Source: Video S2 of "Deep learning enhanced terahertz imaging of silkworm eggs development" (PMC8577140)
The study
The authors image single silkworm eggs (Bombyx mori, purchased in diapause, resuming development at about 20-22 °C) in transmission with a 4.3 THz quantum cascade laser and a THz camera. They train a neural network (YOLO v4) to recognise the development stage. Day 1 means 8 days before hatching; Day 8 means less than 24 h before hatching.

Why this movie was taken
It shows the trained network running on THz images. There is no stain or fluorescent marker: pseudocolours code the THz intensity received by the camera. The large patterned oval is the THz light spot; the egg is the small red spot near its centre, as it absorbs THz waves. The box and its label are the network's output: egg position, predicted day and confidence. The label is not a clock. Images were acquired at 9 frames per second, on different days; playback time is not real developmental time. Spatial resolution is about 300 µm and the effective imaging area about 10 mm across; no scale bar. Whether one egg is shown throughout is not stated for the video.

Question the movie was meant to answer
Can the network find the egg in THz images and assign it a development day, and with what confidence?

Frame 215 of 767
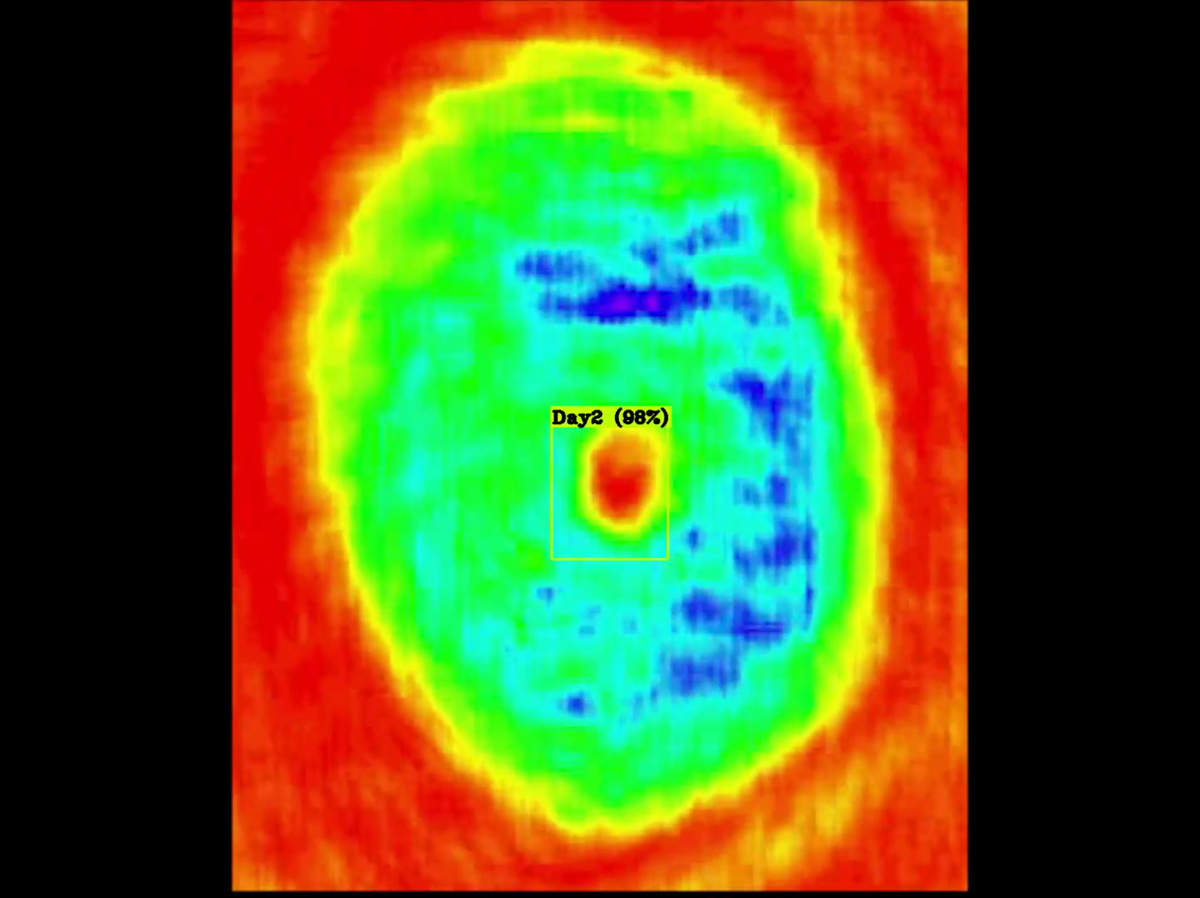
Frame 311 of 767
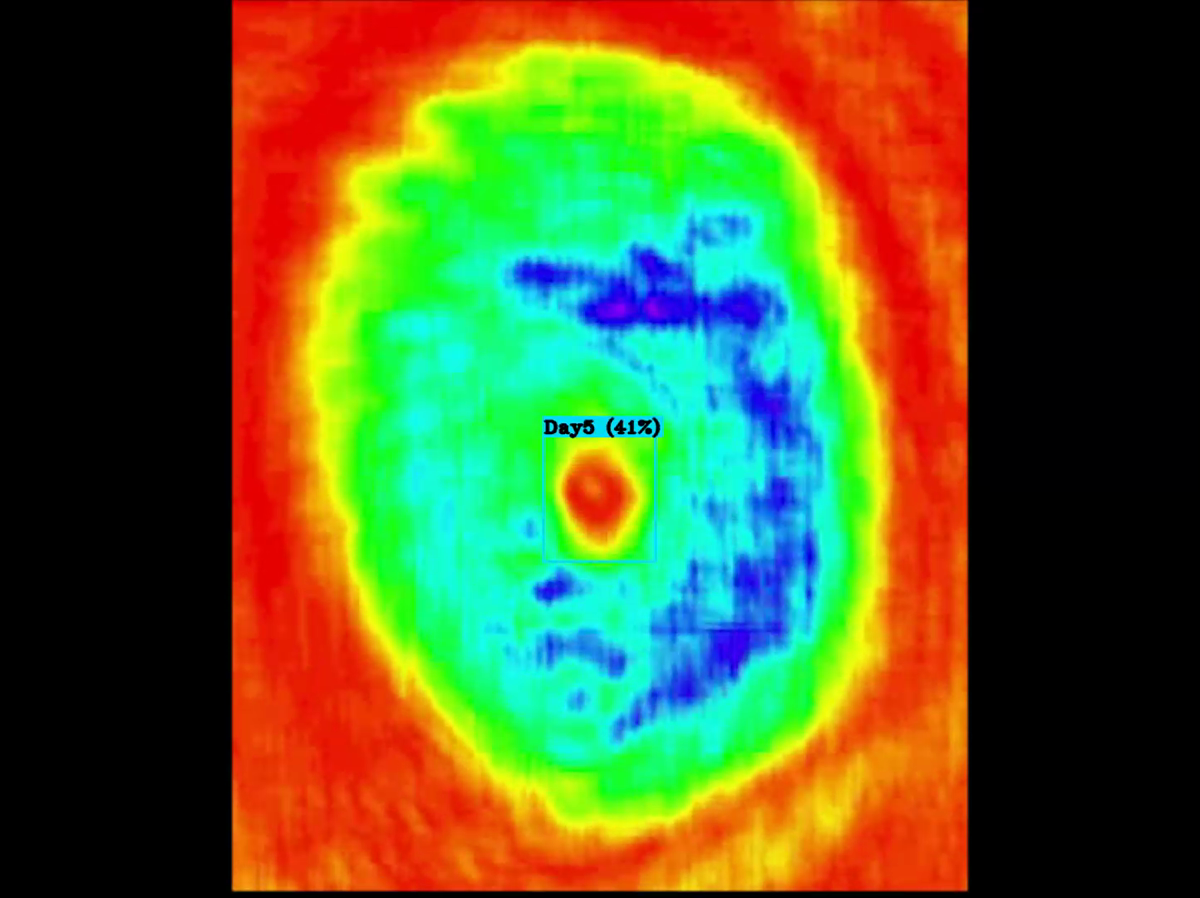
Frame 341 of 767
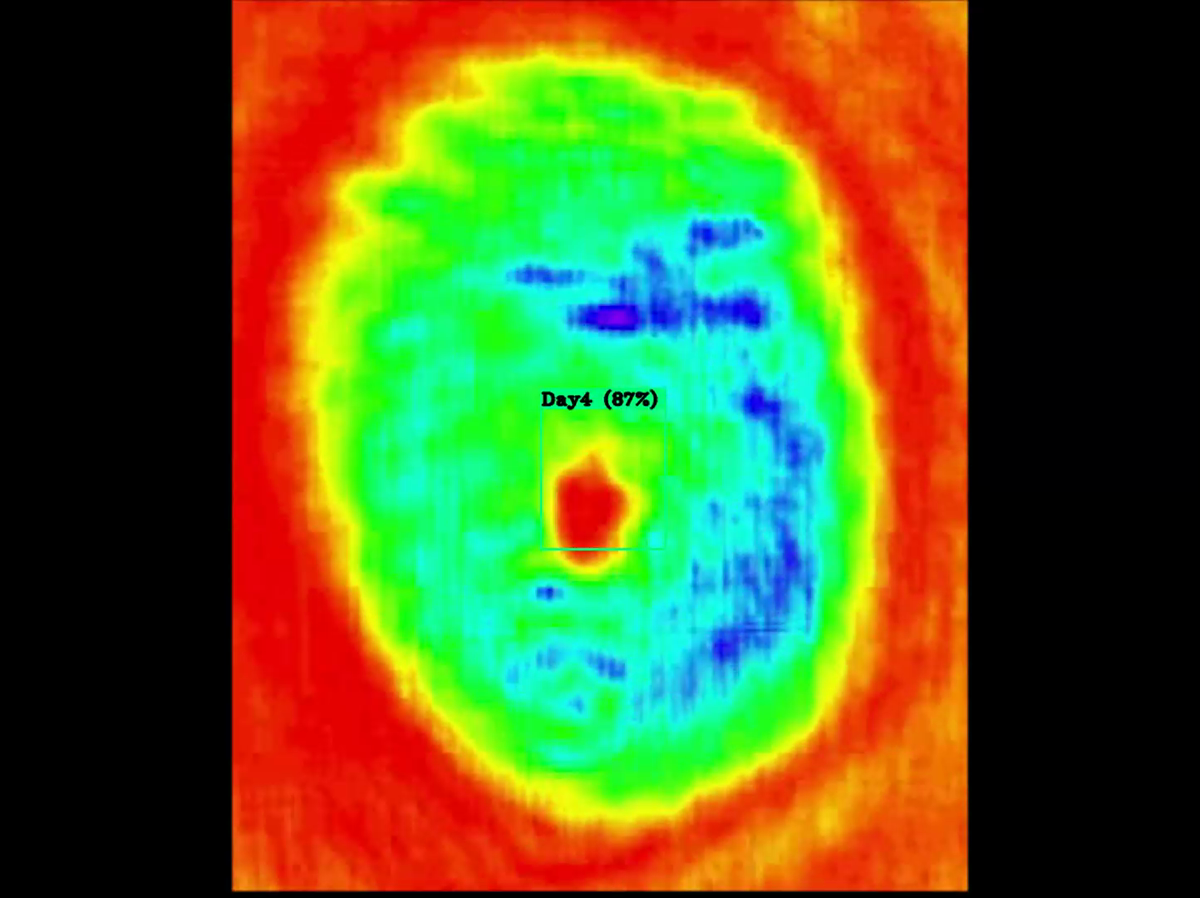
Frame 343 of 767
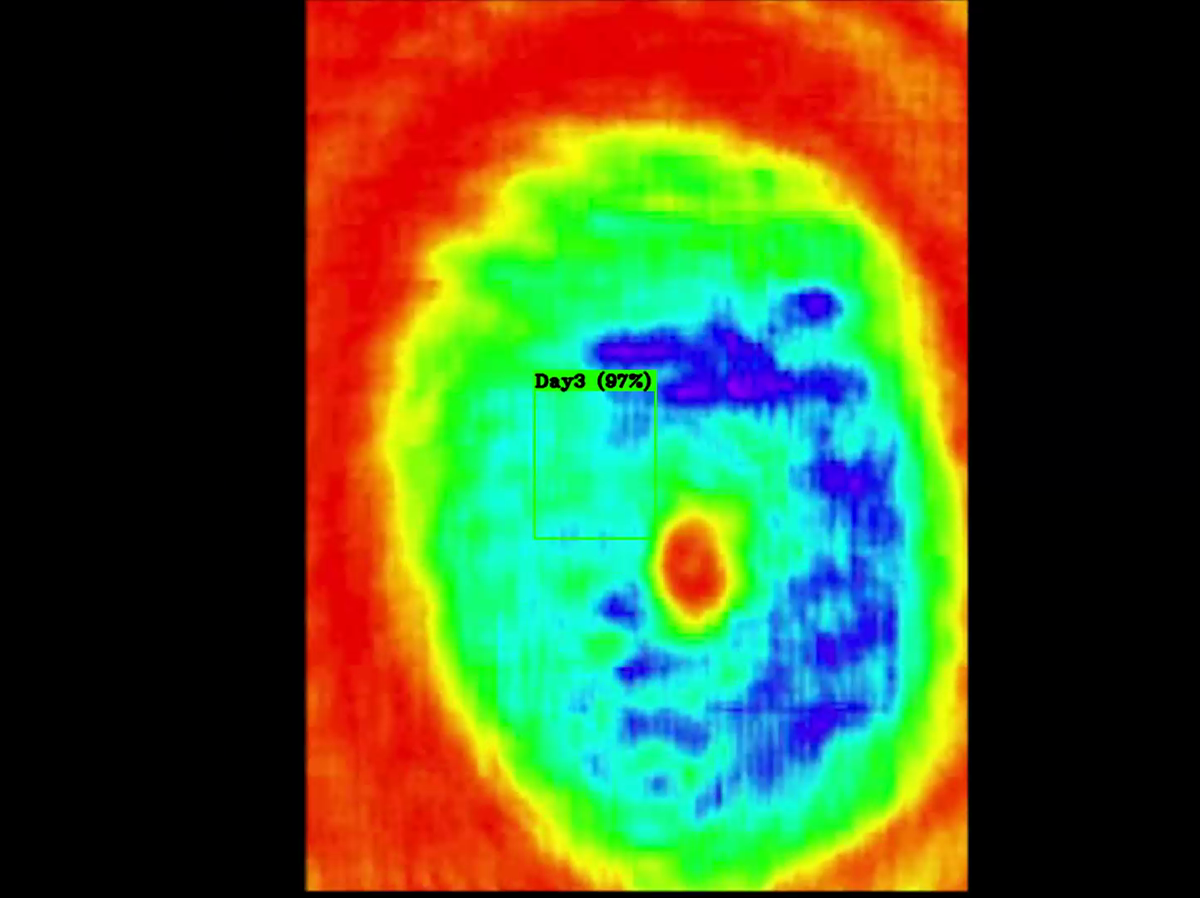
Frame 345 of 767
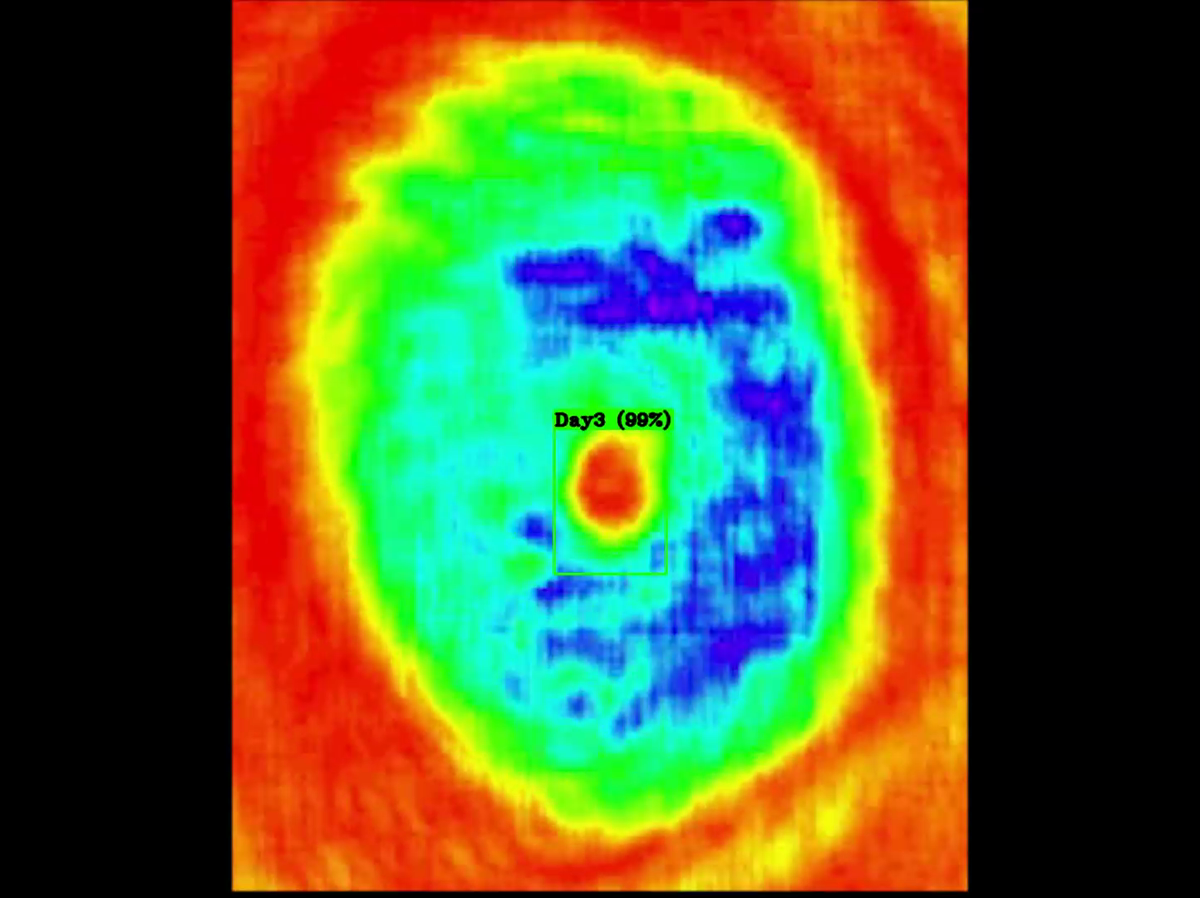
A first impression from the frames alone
The stray calls lean almost entirely toward older eggs. Seen: in the contact-sheet stills, all nine minority calls in the Day 2 to Day 5 runs are older than their run (Day 4 in the Day 2 run; Day 5, 5, 4 and 5 in the Day 3 run; Day 5, 7 and 6 in the Day 4 run; Day 6 in the Day 5 run). The notes list only two younger exceptions there (Day 1 at 86%, Day 2 at 42%). Errors caused by vague images should spill both ways. The Day 1 run can only err upward and is left out. The Day 6 run does not follow the bias: Day 5 three times, Day 7 once. Inference: the classifier may be biased toward late classes, or some eggs may really be ahead of their nominal day. Insect batches, including eggs released from diapause, do not develop in perfect synchrony, so some 'errors' could be fast embryos. The images cannot separate these explanations.

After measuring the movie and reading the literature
Egg-age software errs older; boxes miss eggs
In this video the software's wrong ages for Day 2 to Day 5 silkworm eggs are almost always too old (44 of 46), but its boxes barely follow the eggs shown in the same frames, so the errors cannot be used as evidence of fast-developing embryos.

Do the network's mistakes about silkworm egg age lean toward "older", and could that reveal embryos ahead of their batch? The decisive tests, following numbered eggs to hatching or rerunning the model, could not be done here, so the cause stays untested.

The lean is real in this video. Among 384 readable frames (half the file), 44 of 46 wrong calls in the Day 2 to Day 5 runs are older. Early days have more older classes to fall into, so the fair expectation is about 31; the excess holds (p about 5e-6 if frames are independent). Thirty of the 44 overshoot by two to four days. The short Day 6 run goes the other way, 3 of 4 younger. I claim nothing for Days 7 and 8, which have no run here.

The biological reading has two problems. First, the Methods take the eight days before each egg's hatching. As I read that, a fast egg is already aligned, and only one that looks days old yet hatches on schedule would be miscalled.

Second, the boxes barely follow the eggs displayed with them. With box sides measured in 367 frames, box and egg centres correlate at r=0.10 and 0.04, and no even lag to 12 frames does better than 0.12. The egg core protrudes from its box in 16.9% of frames, against 17.7% when boxes are shuffled within a run. In frame 343 the picture jumps and the box does not. Against this: a faint horizontal correlation (p=0.025), moderate ones among 30 Day 6 boxes (0.32 and 0.48), and odd lags tested only on 17 stills read by eye. Some pairing may survive. Still, a given label cannot be trusted to describe the egg beside it.

Consistently, miscalled frames resemble the called day no more than their run-mates outside the egg (0.120 against 0.120; planted control 0.45). Egg features lean slightly that way (p=0.09), but that classifier is weak.

Possible causes are class bias or acquisition cues. The light-spot background alone names the run in 62.5% of frames, so age and session are confounded; its errors also lean older overall (72 to 35), though not for Day 5.

The paper prints accuracies, not error direction. Its 1,144 test images, 143 per day, match the movie's run length; if they are the same images (inference), 83% agreement here conflicts with about 98.5% in print. Signed age errors are already reported for zebrafish (PMC10602791). What is new is a caution about one video, not biology.

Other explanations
1. Fast embryos (about 3%). For: zebrafish siblings differ in growth rate (PMC10703695); egg-only features of miscalled frames lean slightly to the called day (P(called) 0.176, null 0.161+/-0.011, p=0.09; planted 0.202). Against: Methods select "the data of each silkworm egg 8 days before hatching", which I read as days counted back from each egg's own hatching, so an early hatcher is already aligned; 30 of 44 errors are 2-4 days; called-older eggs show no shift in estimated day (-0.002 day). The egg-only test is weak (29% accuracy).

2. Class bias of the detector to late days (about 50%). For: 44 of 46. Against: classes balanced by design; Day 6 run leans younger (3 of 4). Test needed, rerunning the deposited model, could not be run here.

3. Session or light-source cue (about 20%). For: background names the run; its own Day 2-5 errors lean older, 72 to 35. Against: its Day 5 errors lean younger, 3 to 21; miscalled frames' backgrounds do not match the called day, though mispaired overlays blunt that test.

4. Overlapping labels or boundary mixing (under 10%). Six inspected frames overlap, with either call on top; errors run through whole blocks.

5. Misreading by the first reader: rejected by the full table.

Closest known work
Nearest opened: PMC10602791 (KimmelNet, zebrafish; passages). Same: a network's signed age errors, positive on average in every listed test (0.30-1.47). Differs: continuous age, optical images, saliency maps showing background contributes little.

PMC8577140 (source, opened): same eggs and network; accuracy only, no error direction.

PMC10703695 (opened, passages): sibling embryos vary in tempo, with predictions tied to known images.

PMC9500039 (opened, passages): improper image-level splits inflate OCT accuracy by 5-30%.

PMC12025131 (opened, passages): silkworm hatching rates; no hatch-timing spread in the passages returned.

PMC10767127 (abstract only): background bias in networks.

Left as new: only the signed table of this video and the box-egg mismatch, a caution about one supplementary video.

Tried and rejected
- Constant overlay lag: no even lag to +/-12 frames, none in a same-parity scan to +/-400 (best mean r 0.13); odd lags weakly tested.
- Same egg order in every run, so that one fast egg is repeatedly called old: egg area at lags 260-310 gave r between -0.22 and 0.15; joint older calls did not peak.
- Misfiled images from the called day: backgrounds do not match.
- Block boundaries as the source: errors run through whole blocks.
- Image-block boundaries from background: first four within about 4 frames of the label changes; the fifth failed (746 against 716), perhaps because the Day 6 block is short.
- Egg-only classifier: its errors lean younger (142 to 83), opposite to the network.

